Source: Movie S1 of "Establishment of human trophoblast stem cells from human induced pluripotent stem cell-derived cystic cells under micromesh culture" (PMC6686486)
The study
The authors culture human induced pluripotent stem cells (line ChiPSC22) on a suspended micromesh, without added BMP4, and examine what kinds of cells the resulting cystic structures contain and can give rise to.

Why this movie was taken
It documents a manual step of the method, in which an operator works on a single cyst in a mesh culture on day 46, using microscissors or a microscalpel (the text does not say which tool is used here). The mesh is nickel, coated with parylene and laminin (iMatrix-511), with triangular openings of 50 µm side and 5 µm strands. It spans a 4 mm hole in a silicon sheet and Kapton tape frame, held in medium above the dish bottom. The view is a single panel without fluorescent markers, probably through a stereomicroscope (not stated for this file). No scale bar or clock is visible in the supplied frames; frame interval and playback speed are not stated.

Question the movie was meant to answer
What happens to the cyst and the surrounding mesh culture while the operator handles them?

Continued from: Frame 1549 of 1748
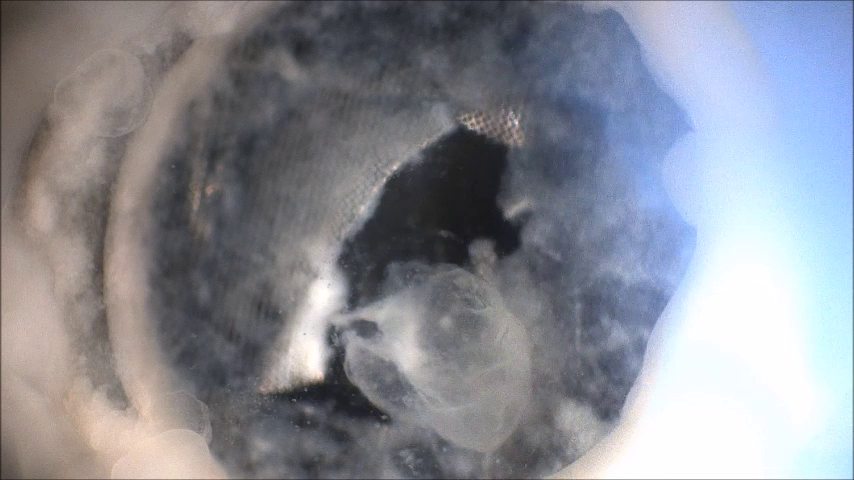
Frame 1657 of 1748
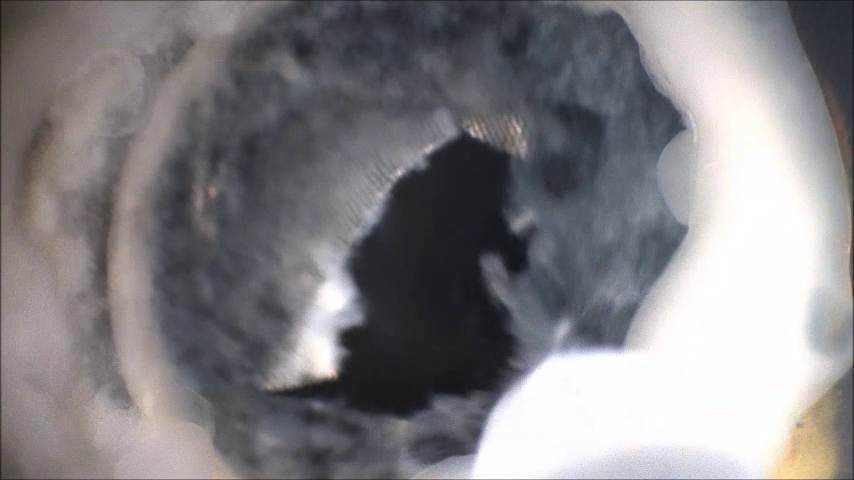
The cyst has left the cut site, completing the case for release: no bridge to the surrounding sheet remains in view. It first drifts slightly toward the far sheet, then stays almost still, probably resting on the hole's margins. When a broad, pale implement arrives, perhaps a wide pipette tip or scoop, the sac turns and shows its pitted base more fully. It is still recognisable beside the mouth, then gone about three frames later. So sudden a loss, with the neighbouring sheet drawn toward the mouth, fits aspiration best. Scooping, or a drop through the hole, cannot be excluded, so intact recovery is not shown.

The hole continues beneath where the cyst lay. Its rim-side edge now bends and streaks toward the implement, with the small tag elongated, tilted and pulled more than 0.1 mm from its earlier place if the opening is 4 mm. The far cut edge shifts the same way by slightly less, so the load is carried across the flexible cell-mesh layer, although refraction at a disturbed medium surface may add to it. The outer frame does not move. The small rim dome persists, confirming that its earlier fading was haze.

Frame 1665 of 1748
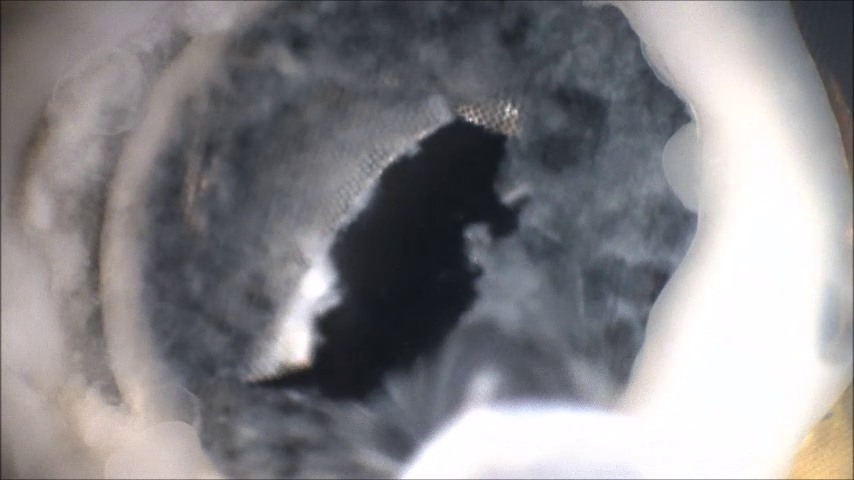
The rim-side cell-mesh sheet springs back as the implement's pull eases, and is then carried past its resting place into the hole. The visible hole loses about a tenth of its area within three frames and then changes little, much too fast for cells to migrate or proliferate. The small tag goes from stretched to short and upright, ending more than 0.1 mm beyond where it sat before the implement arrived, on the side away from the mouth. Recoil alone should settle at the resting place, so the implement is probably now pushing the sheet, or medium against it. Glinting specks in the tag suggest that it contains mesh strands, with the cells still adhering to them.

A translucent arch with curved streaks then takes shape at the mouth and gains a bright centre. It is probably the flexible sheet buckling or being drawn up; cyst wall caught at the opening is the alternative, since suction could deform a soft sac. No whole, rounded cyst is recognisable, so intact recovery is still not shown. The far cut edge keeps its shape but shifts away from the implement by a similar distance while the outer frame stays still, so the load reaches across the suspended sheet instead of staying on the rim side; refraction at a disturbed surface may add to it.

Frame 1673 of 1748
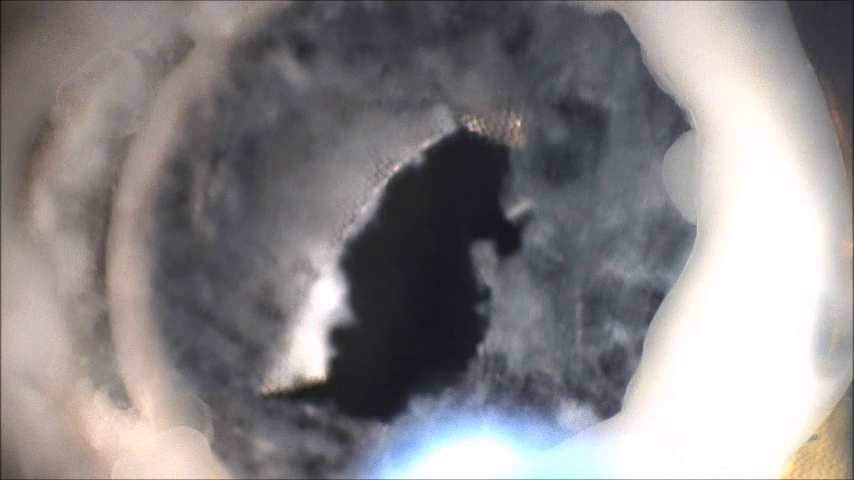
The rim-side sheet unbends as the implement backs away, so its bonds to the mesh and between its cells have probably survived the distortion. The implement first spreads over it, and the sheet's cut edge slants further into the hole as a smooth, blurred band, about 0.4 mm past its resting line if the opening is 4 mm. The edge then drops back within about three frames, reopening the lower part of the hole with a ragged fringe, while the ordinary mottled cell layer reappears behind it. Rapid reversal with load points to elastic mesh-backed tissue, not cell movement.

The far cut edge is pushed some 0.3 mm the same way and returns as fast, supporting my view that the implement was pushing the suspended sheet as a whole. Both edges come back almost exactly to where they lay before it arrived, so little permanent stretch is visible.

The translucent arch is gone where the sheet has flattened, favouring a temporary buckle, although cyst wall could have left with the implement. No rounded cyst is visible in the hole or on the uncovered sheet, which fits removal, but the implement still hides part of the lower edge, so intact recovery remains unshown.

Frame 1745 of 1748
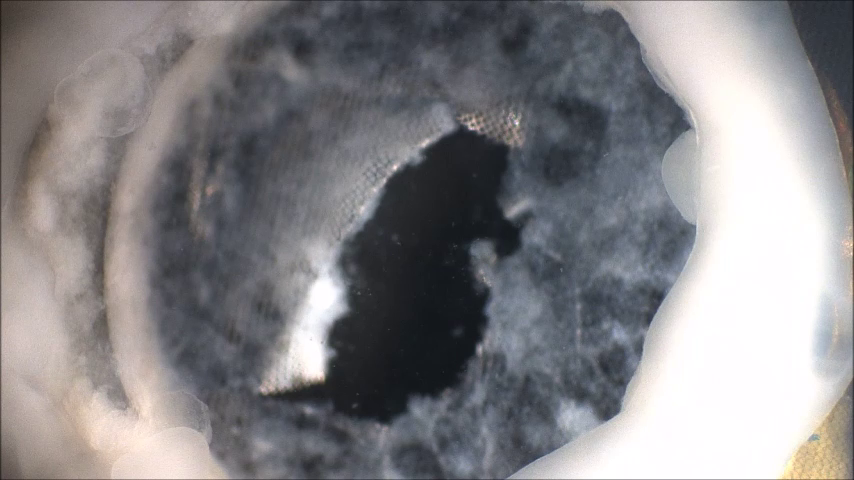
The remaining cell-mesh sheet comes to rest with the cyst gone. Once the implement leaves, the whole lower edge of the hole is exposed. The edge then holds still, so nearly all the elastic recovery was over by the time the load came off. Cells stay on the sheet right up to the ragged margin. The hole neither gapes wider nor closes, probably because the nickel strands carry most of the tension, and any cell-driven repair would need far longer than this.

No sac lies in the hole or on the sheet, and the translucent arch has not returned. Removal with the implement is therefore the best explanation, though its intactness and fluid content on leaving remain unshown.

Sharper focus resolves open grid along the far and upper cut edges, supporting sparse or stripped cells there, and glinting strands in the small tag. The small rim dome keeps its shape, so the damage stayed local and neighbouring cyst-like structures were apparently spared.

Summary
The human iPSC-derived culture forms a composite layer of cells on laminin-coated mesh, carrying a thin-walled cyst that is probably an epithelial sac inflated by fluid transport. In other mesh cultures, mouse stem cells fill suspended openings through cell-cell contact and later raise dome-shaped cysts (PMC6481735), and in kidney-cell domes wall tension balances luminal pressure (PMC10690596). At frame 1 the cyst is smooth, convex and anchored through a pale, cloudy region. From frame 221 it deforms under the blade without collapsing. By frame 441 cells and mesh are parting together beside it. The support then fails around the base (frames 661-1157): it opens on the rim-facing, lower and upper sides. At frame 833 the pitted base travels with the cyst, so adhesion there outlasts the surrounding support; a fold in the cut mesh holds it aside until the blade snags the edge and it springs back (about 850-870). The far-side hinge gives way by frame 1333, and the cyst appears free between frames 1381 and 1541, drifting and turning with a wrinkled wall. Its outline has by then fallen to about 40% of the starting area. A broad implement arrives from about frame 1624, and the cyst vanishes beside it between 1645 and 1648. The whole suspended sheet is then pulled, pushed and returns to rest by frame 1745, leaving a stable hole. Times are frame numbers because the real interval is unknown.

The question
The movie answers this clearly for release and partly for the cyst's condition. The cyst is excised with a patch of its base rather than peeled off: the support is cut beside it (frames 441-1157), the last broad hinge fails (1333), and the sac then drifts without recoil (1541-1549). It bends, tilts and turns without wholesale collapse, but its outline shrinks step by step (at least 85% of the start at 441, about 60% at 685, 45% at 1168, 40% from 1435) and its wall creases. Partial fluid loss is therefore likely, although depth is unseen and turning contributes. Aspiration by the implement is the best explanation for its sudden absence (1645-1648), but the transfer is not seen, so intact recovery is not shown. The surrounding culture keeps a ragged hole, bare mesh along some edges and otherwise attached tissue; cut edges return almost exactly to their earlier positions, and the rim dome persists. Cell identity and viability cannot be judged.

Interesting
1. The cyst shrinks in outline during cutting, before release, and its freed wall wrinkles (685, 1168, 1541). The lumen may leak through the handled wall or base, or the attached sheet may have kept the sac spread out. Shrinkage and wrinkling are clear; I favour a slow leak, but the cause is uncertain. Fluorescent dextran in the lumen, volume imaging and pressure measurement before and after cutting would separate these.

2. The cyst's base is thick, pitted and stays with the sac (833, 1541). It could be a neck joining sac to sheet, with a lumen opening there, or just folded tissue. An opening would also offer a route for fluid loss. I am fairly confident of the attachment, but not of an opening. Sections stained for ZO-1, laminin and F-actin, plus dye injection, would test this.

3. Cells look sparse along the far and upper cut edges (1345, 1745), while other margins keep tissue. Adhesion may vary across the mesh, or the blade may have stripped cells. The second seems likelier. Imaging the same sites before and after cutting, with nuclear, integrin and laminin staining, would distinguish them; later time-lapse would show whether cells recolonise bare strands.

